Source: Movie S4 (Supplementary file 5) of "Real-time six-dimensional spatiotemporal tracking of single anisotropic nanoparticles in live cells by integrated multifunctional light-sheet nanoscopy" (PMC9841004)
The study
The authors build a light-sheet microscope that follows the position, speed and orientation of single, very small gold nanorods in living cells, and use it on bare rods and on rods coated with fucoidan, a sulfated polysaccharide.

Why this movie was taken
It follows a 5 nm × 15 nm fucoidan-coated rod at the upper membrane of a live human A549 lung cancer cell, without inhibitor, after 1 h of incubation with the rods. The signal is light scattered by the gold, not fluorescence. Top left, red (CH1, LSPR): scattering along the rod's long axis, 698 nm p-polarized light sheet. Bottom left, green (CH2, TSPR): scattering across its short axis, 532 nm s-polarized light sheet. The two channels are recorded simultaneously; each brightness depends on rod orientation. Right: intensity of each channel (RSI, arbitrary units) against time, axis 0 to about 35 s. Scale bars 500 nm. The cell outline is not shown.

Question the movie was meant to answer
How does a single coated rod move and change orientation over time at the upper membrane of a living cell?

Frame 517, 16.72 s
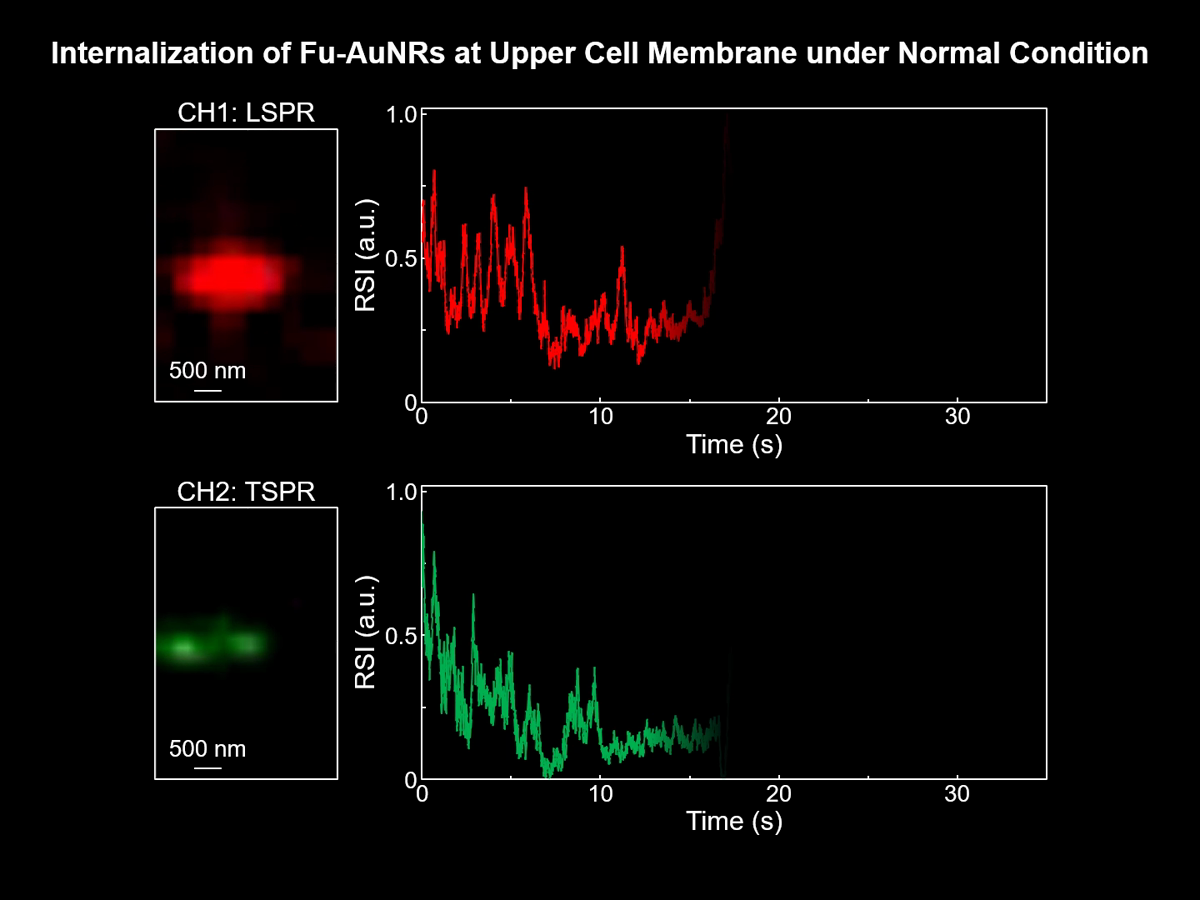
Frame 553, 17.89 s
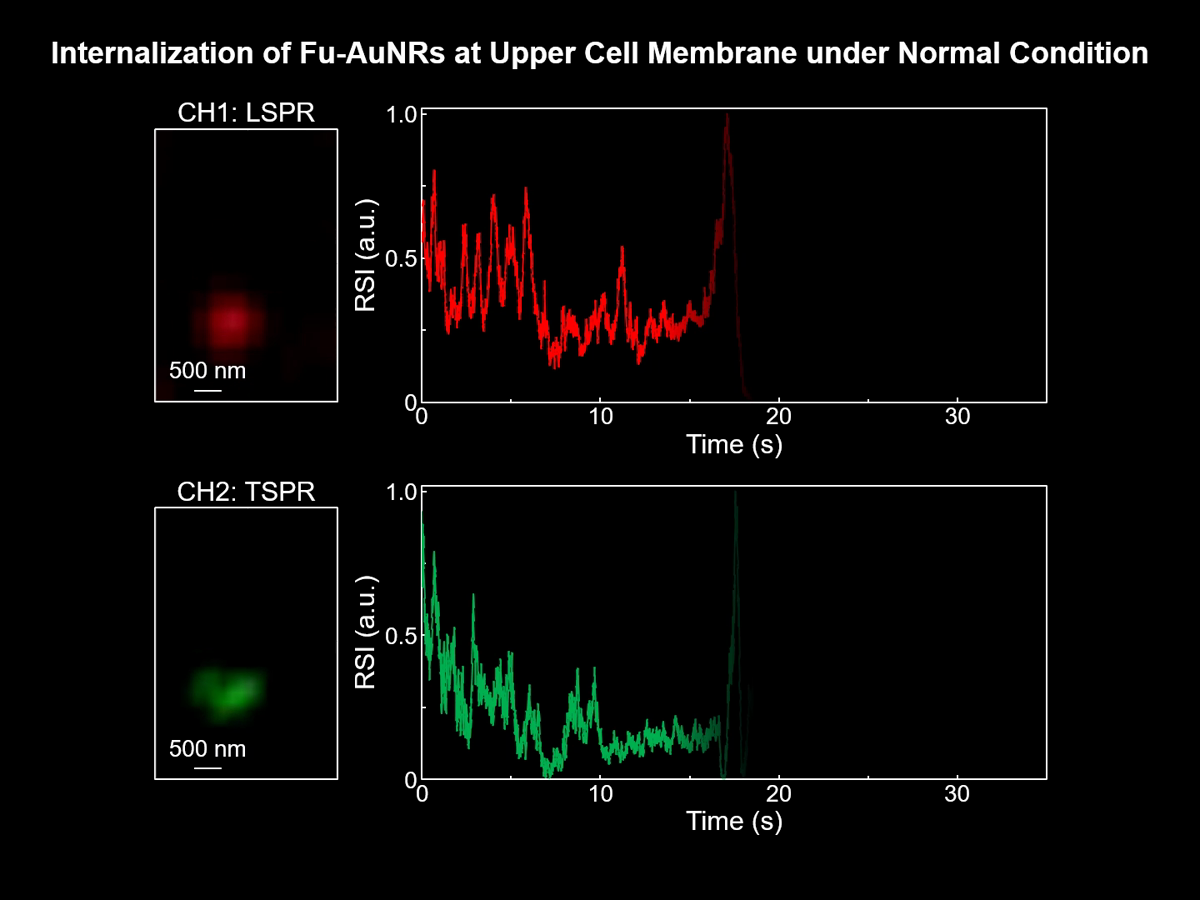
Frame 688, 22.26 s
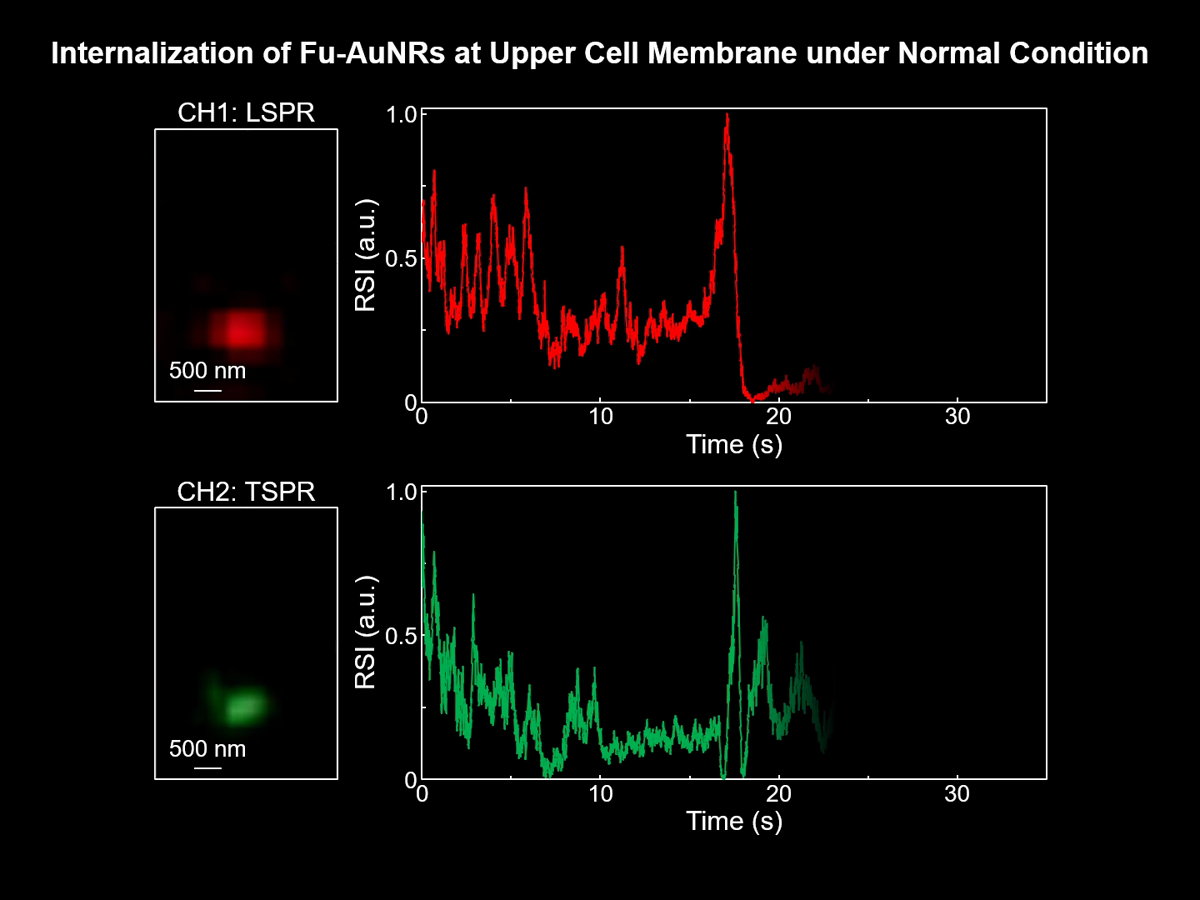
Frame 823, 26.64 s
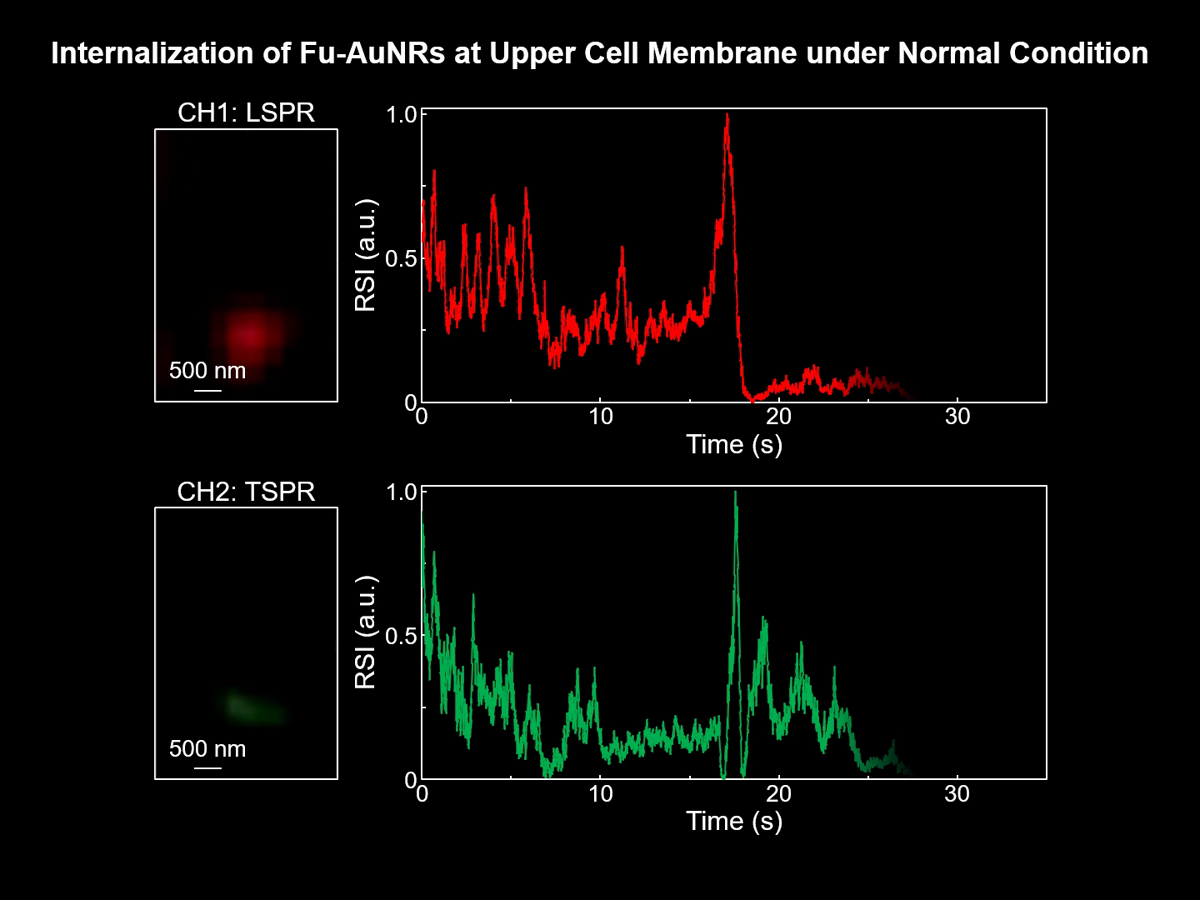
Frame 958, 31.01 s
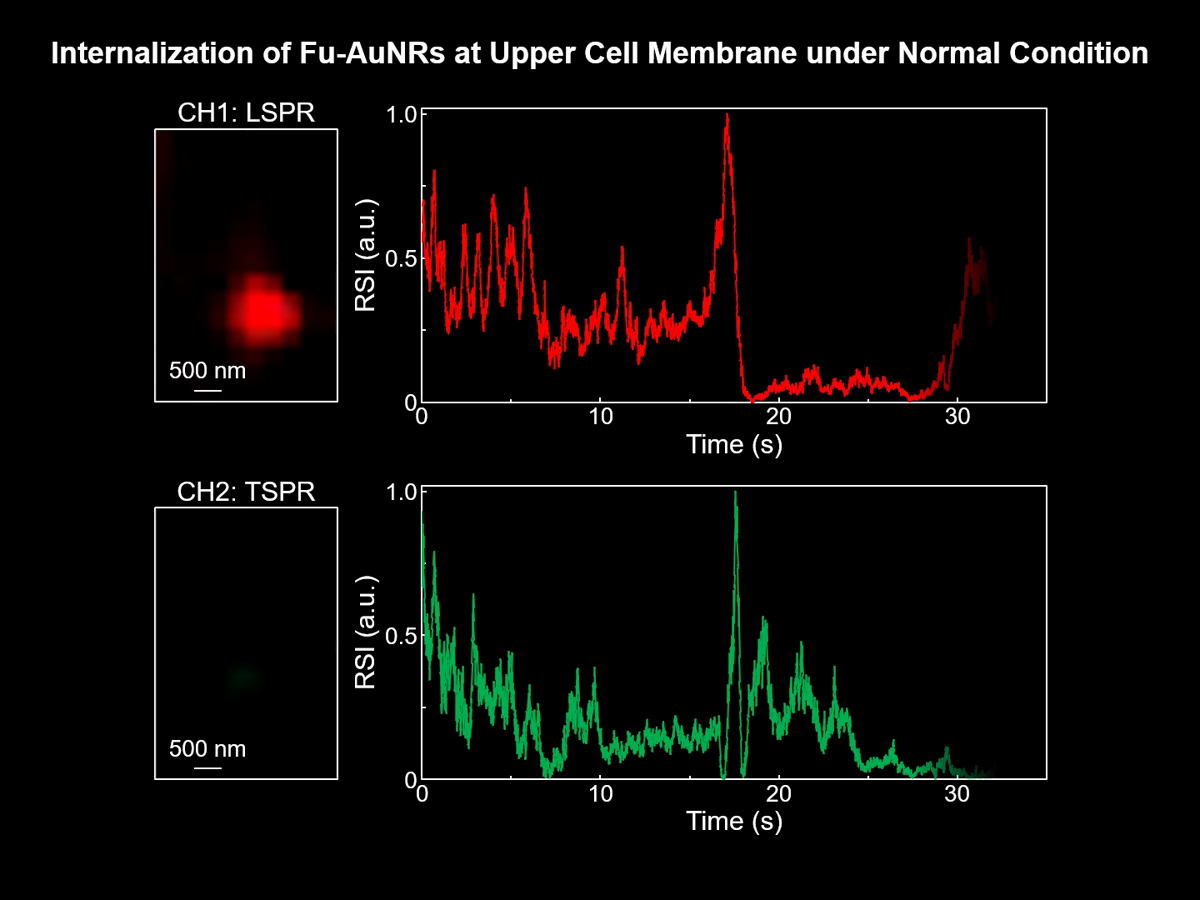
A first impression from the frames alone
Possible reversible pairing of two rods: a low-LSPR state starts when two spots merge and ends as the channels separate. Seen: LSPR collapses as the two TSPR spots merge near 17.9 s and stays low for about 10 s while TSPR remains active until about 24 s. LSPR recovers after about 29 s, when the LSPR and TSPR centres become clearly offset and TSPR looks two-lobed. Established: gold rods within roughly a particle width couple plasmonically and shift their long-axis resonance, which can weaken scattering at a fixed wavelength such as 698 nm. Inference, speculative: this interval could be a transient pair or crowded carrier rather than one rod held at one tilt or wrapped by membrane. It would explain the sharp entry and exit better than gradual gripping.

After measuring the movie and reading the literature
Dim spell is probably not two rods pairing
In one recording, a gold-rod spot on a cell goes dim in its long-axis colour for about 11 seconds after a sudden 1.5-micrometre slide, but the dimming starts while two spots are still 0.8 micrometres apart, so it is not timed like two rods joining; the cause is untested, and a second spot nearby casts some doubt on the one-rod reading.

A fucoidan-coated gold rod on a living A549 cell slides about 1.5 um, then its long-axis (LSPR) scattering is very weak for about 11 s before returning. The first reader asked whether two rods had paired and separated. There is one such event, so every statement here rests on one entry and one exit.

Limits first. Pairing needs a spectrum or a particle count, and tilt needs unclipped intensities; none can be had from this display. The one test that could be run, whether the spots converge before the dimming, came out against pairing.

The dim interval is real: LSPR averages 0.26 before the slide, 0.03-0.06 from 18.2 to 28.4 s, and 0.37 after 30 s; short-axis (TSPR) scattering stays active until about 24 s. Two TSPR spots, 0.84-1.13 um apart, move down together for about 0.4 s.

LSPR has fallen from 0.94 to 0.70 while they are still 0.84 um apart. Near-field coupling acts over about one particle diameter (PMC3314600). The left spot then fades within 0.13 s, TSPR almost disappears, and one spot returns. Most of the LSPR fall does follow this, which favours the first reader. At exit, channel offset drifts from 24.5 s and jumps at 29.3 s, before LSPR rises, but relaxes during the rise; clear doubling comes at 32-33 s, after recovery.

A low-LSPR, bright-TSPR state with one spot occurs in one clean interval of the attaching-side movie; four other dim-LSPR bins there had several weak TSPR peaks, so that control is weak. A native rod in Fig. S17 also shows an LSPR floor.

The favoured, untested reading is that the scatterer tilts or relocates in the fast step (about 50%). The paper already plots the interval in Fig. 3d as low elevation during transport, with a 0.2 um axial step in Fig. 3b. Larger rods in A549 cells showed a similar sequence and a 300 nm axial excursion (PMC5638882). Against it, both channels are low together at 24.5-28.4 s (r 0.60), and the red width ratio goes 1.5, 1.05, 1.1 without returning, unlike Fig. 3b.

What is left is a caution for this record: a second co-moving spot and a 0.4 um change in channel offset suggest more than one scatterer may contribute, whereas the authors' analysis assumes one. Reversible pairing has been shown in liposomes with spectral evidence (PMC5983364); none exists here.

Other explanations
1. Reversible near-field pairing (first reader): about 7%. Tests needed: spectrum, particle count, lobe convergence. The first two cannot be run; the third came out against it. For: a second spot at entry; 0% doubled TSPR at 18-28 s, as a merged pair would also give; most of the LSPR fall follows the moment the peaks become one; offset jump at 29.3 s. Another brief case: doubled TSPR in 53% of frames at 6-7 s, when LSPR also drops (from about 0.75 to 0.15 by 7.5 s), but TSPR is dim there. Against: LSPR falling at 0.84 um separation (about 50 rod lengths); doubled TSPR at 0-3 s (25-40% of frames) and 32-33 s (62%) without LSPR at floor; TSPR fades at 24 s with no matching LSPR change. Sign undetermined: these rods absorb at 730 nm, so at 698 nm end-to-end coupling would dim and side-by-side could brighten (established knowledge).
2. Uncoupled multiple scatterers: 20% (inside the best explanation). For: co-moving lobe, offset, width ratio. Against: one TSPR lobe throughout 18-28 s; late green weak.
3. Axial move or defocus as main cause: about 18%. For: Fig. 3b; both channels low at 24.5-28.4 s. Against: 0.2 um is small beside 1.2-1.4 um sheets, and TSPR is bright at 18.3-24 s.
4. Background or coherent speckle making the left lobe: about 20% for that lobe only. MOESM6 has many weak green patches. Against: similar brightness (237 v 243) and shared motion.
5. Illumination or stage change, or another unmodelled cause: the remainder; untestable here.

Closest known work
Nearest: PMC9841004 (source, opened): plots the same interval and explains it as tilt after uptake. Left as new: only the timing mismatch with the second TSPR lobe and the channel-offset change, in one event.
PMC5638882 (opened, passages): transferrin gold nanorods in A549 cells; active rotation, quiet period, sudden release, and a 300 nm vertical excursion and return. Same sequence; differs in DIC and larger rods; no pairing in passages read.
PMC5983364 (opened, passages): two 55 nm gold particles in a liposome bind and unbind reversibly, read by two wavelengths flanking the resonance. Same idea as the first reader's; differs in vitro, spheres, with spectral evidence.
PMC3314600 (opened, passages): live-cell plasmon coupling of clustered 60 nm gold labels on ErbB1; coupling resolves contacts of about one particle diameter. Same kind of event, spectrally verified.
PMC10885195 (search opening only): a large gold rod senses about 5 nm rods crossing its near field; in vitro.

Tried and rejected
Pairing timed by lobe tracking: not supported at entry (0 of 1), since LSPR loss starts before separation is lost. Fixed channel misregistration as sole cause of the offset: disfavoured; y offset is not monotonic in position (about -40 nm at y 3.55-3.75 um, -235 nm at 3.27 um, -100 to -200 nm at 1.4-2.2 um). Dim green as sole cause: disfavoured by 12 early dim frames, though late green is dimmer still at times (25/255). Counting rods from display brightness: abandoned because both channels clip. First MOESM6 analysis failed for memory, rerun; its time axis in a check needs multiplying by about 1.13 because the panel freezes early. Only every second frame of the main movie was available.

